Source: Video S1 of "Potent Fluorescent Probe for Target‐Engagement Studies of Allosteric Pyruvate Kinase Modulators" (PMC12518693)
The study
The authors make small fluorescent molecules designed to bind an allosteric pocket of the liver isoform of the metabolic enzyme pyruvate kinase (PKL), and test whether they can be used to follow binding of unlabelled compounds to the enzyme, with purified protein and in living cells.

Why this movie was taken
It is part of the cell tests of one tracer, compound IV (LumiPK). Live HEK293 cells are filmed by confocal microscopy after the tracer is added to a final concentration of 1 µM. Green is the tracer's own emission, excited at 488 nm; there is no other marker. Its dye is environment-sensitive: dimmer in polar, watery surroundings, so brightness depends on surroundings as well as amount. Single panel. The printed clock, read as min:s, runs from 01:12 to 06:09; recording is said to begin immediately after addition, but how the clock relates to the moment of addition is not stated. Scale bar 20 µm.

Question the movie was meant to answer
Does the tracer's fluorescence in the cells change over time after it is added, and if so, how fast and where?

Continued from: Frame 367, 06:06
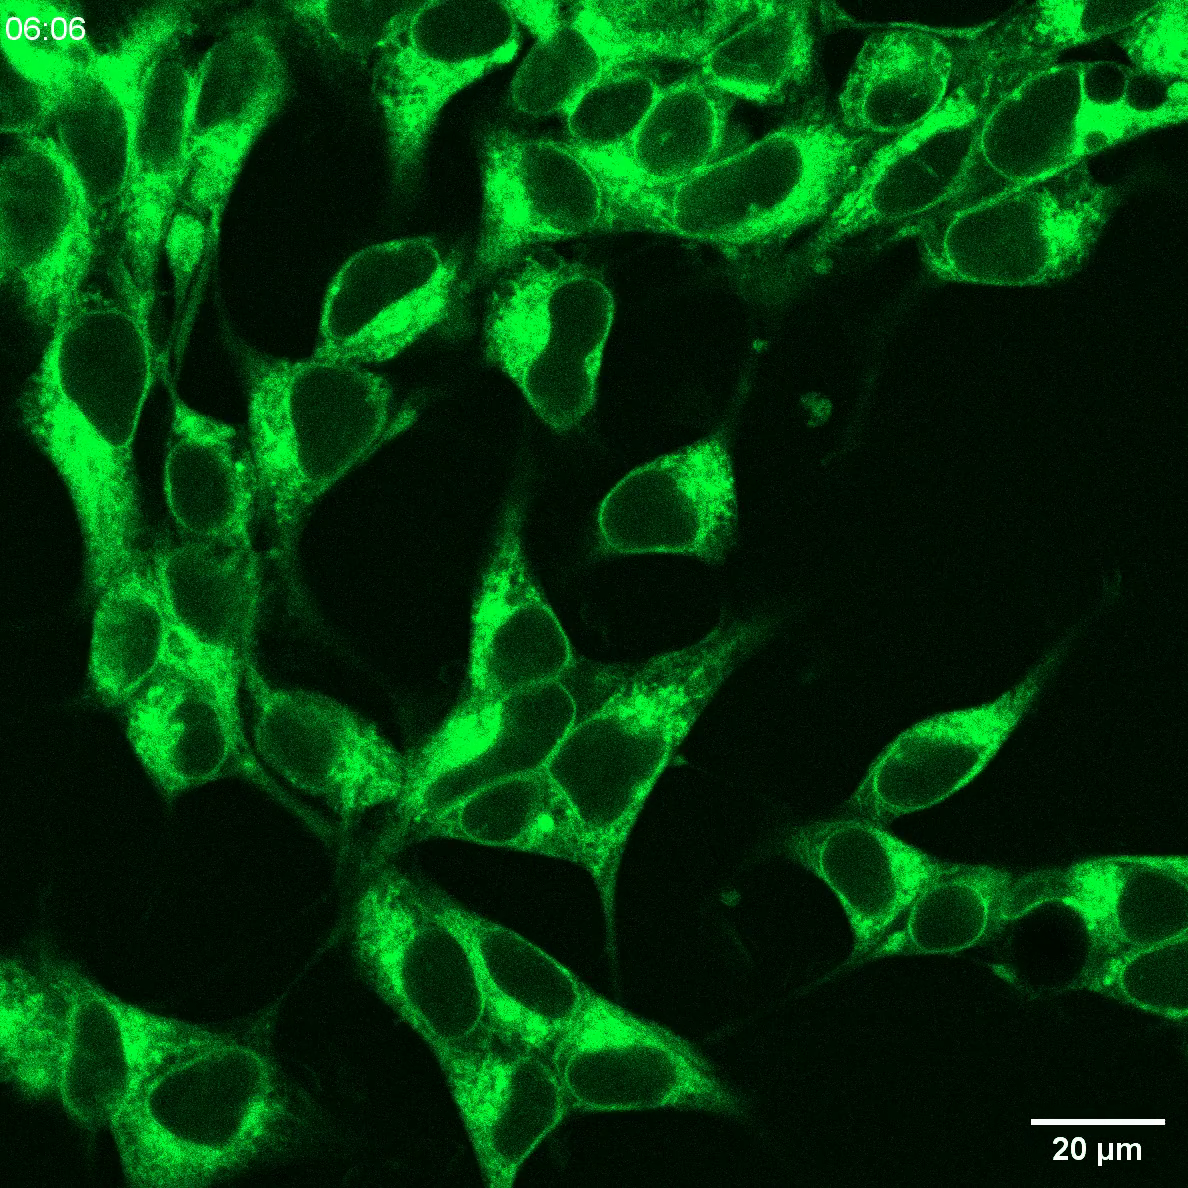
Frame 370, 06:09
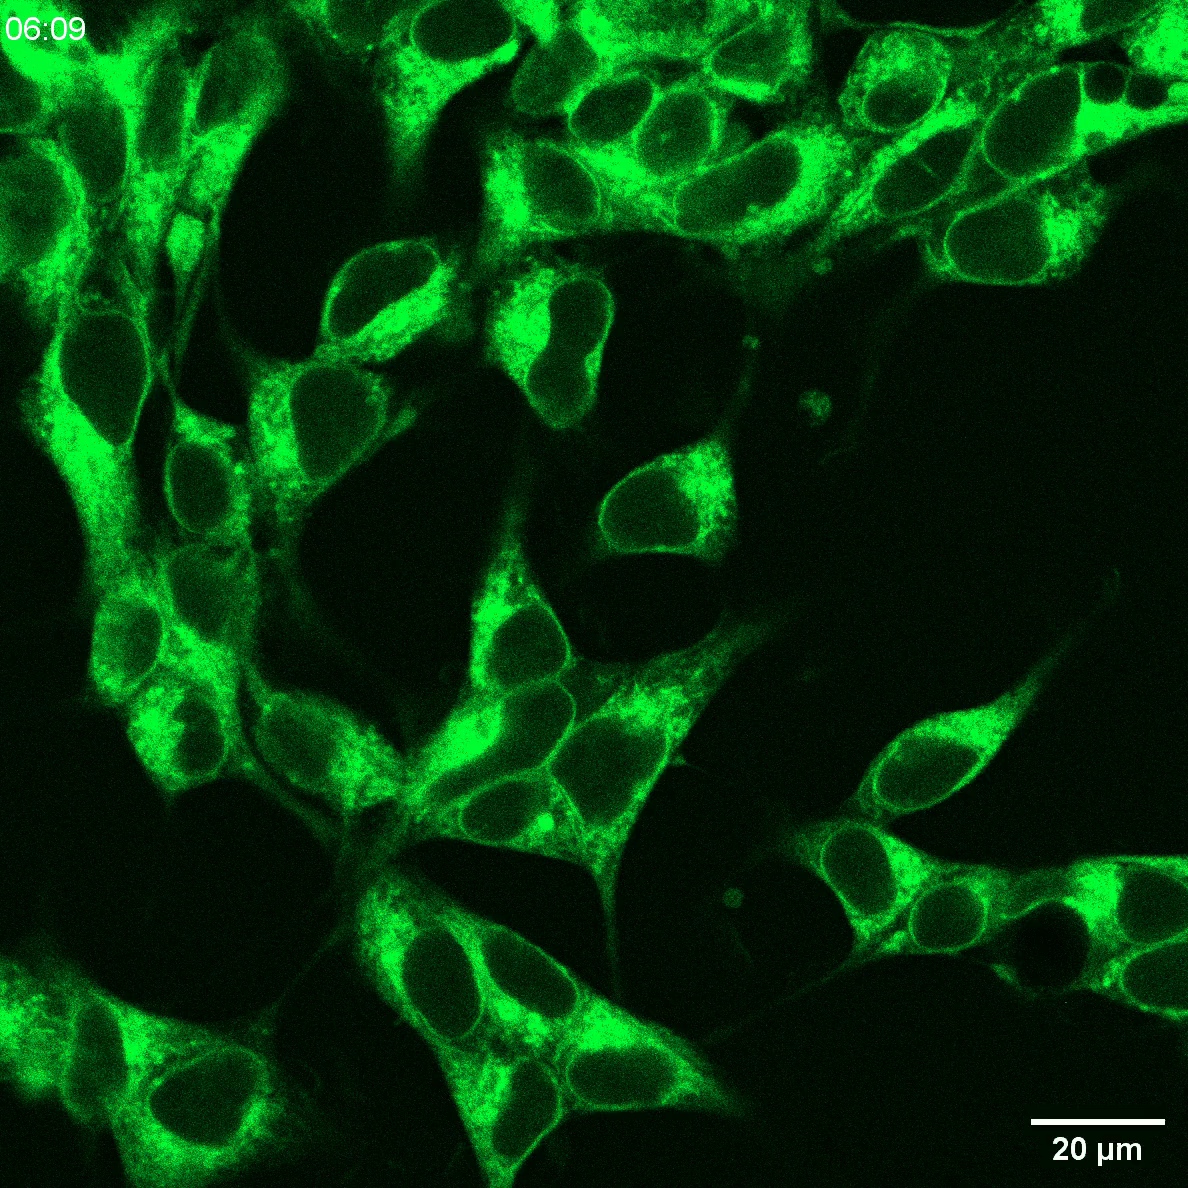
LumiPK does not measurably change in the cells over these last three seconds. Moderately labelled cytoplasm neither brightens nor dims beyond frame-to-frame noise, so the film ends with the tracer still at its steady level, probably with entry and exit balanced. The same pattern remains, with grainy perinuclear cytoplasm and nuclear rims bright and the nuclei and upper-cluster inclusions dim. Only the fine grain shifts, which at this interval could be organelle jitter or detector noise.

The small glowing particle now lies almost against the thin cell process, but given its earlier wandering this need not mean attachment, and no uptake is seen.

The cells therefore answer the movie's question: cytoplasmic emission is flat for the first minute on the clock, starts at about 01:09 in the leading cells and 10 to 15 seconds later in the most distant ones, reaches half its final level near 02:10, slows by about 03:30, and holds from about 04:09, without later redistribution. That shows rapid entry and stable retention once tracer arrives, while the share bound to PKL remains unknown.

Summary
LumiPK is a small molecule that must cross the plasma membrane to reach cytosolic pyruvate kinase, and its dye brightens in less polar surroundings. Emission therefore reports uptake and local environment together. For the first minute on the clock the HEK293 cells showed only unchanging specks, probably autofluorescence. From about 01:09 a diffuse glow began in the cells toward one corner and spread to the cells diagonally opposite over about 15 seconds, as if tracer were arriving through the medium. By 01:45 essentially every cell in view had a labelled cytoplasm, a speed and pattern that suit passive membrane crossing better than endocytosis. Emission rose fastest near 01:50, kept climbing through 02:51, gained only modestly by 03:30, and was near-steady from about 04:09 to 06:09, slipping by only about 2 to 3% in the typical region. Entry and exit probably balanced. Slow uptake offsetting bleaching is not excluded, and the brightest cytoplasm is too near the display limit to judge.

Throughout, the cells held tracer in grainy perinuclear cytoplasm and thin nuclear rims, which suggests endoplasmic reticulum or other organelle membranes, perhaps with a cytosolic pool. Nucleoplasm stayed much dimmer and the medium nearly dark. The cells remained spread without blebbing, and one isolated cell put out and lost a fine branch.

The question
Yes, LumiPK fluorescence in the cells changes over time. It is flat until about 01:06, reaches clear cytoplasmic labelling by 01:45, half its final level near 02:10 and nine tenths near 03:05, and holds from about 04:09. The rise is in the cytoplasm and at nuclear rims, with far less in nuclei and no later redistribution. The movie answers whether and where clearly, but how fast only partly: the clock's relation to addition is unstated, the lag across the field and the accelerating start show that delivery through the medium shapes the early timing, and display saturation hides part of the curve. The membrane-crossing rate itself therefore cannot be read from it. It does not show how much emission comes from PKL-bound tracer.

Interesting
1. Nucleoplasm stays dim while nuclear rims glow, yet it brightens in step with the cytoplasm, at roughly a quarter to a half of moderately labelled cytoplasm from 01:45 to the end. Nuclei probably equilibrate quickly but lack sites that retain or brighten the dye, and membrane partitioning may dominate; out-of-focus cytoplasm could supply part of the nuclear signal. Moderately sure. Test: endoplasmic reticulum and mitochondrial markers, fluorescence lifetime imaging, and PKL knockout or competition.

2. A compact body about 2 µm across beside one nucleus in the central group is about three times brighter than its surroundings from 01:36 to 02:12, filling in step with the cytoplasm. It then reaches the display limit, so its later size and brightness cannot be judged. It may be an endolysosome or lipid droplet that concentrates tracer or brightens the dye. Its presence is sure; its identity is a guess. Test: lysosome and neutral-lipid dyes, with z-stacks at lower gain.

3. Round inclusions in one upper-cluster cell stay darker than that cell's own nucleus while the surrounding cytoplasm fills. They are probably watery vacuoles that exclude tracer or quench its emission. Moderately sure for watery contents, since lipid should light up. Test: transmitted light, a fluid-phase marker, and imaging before tracer addition to exclude a tracer effect.

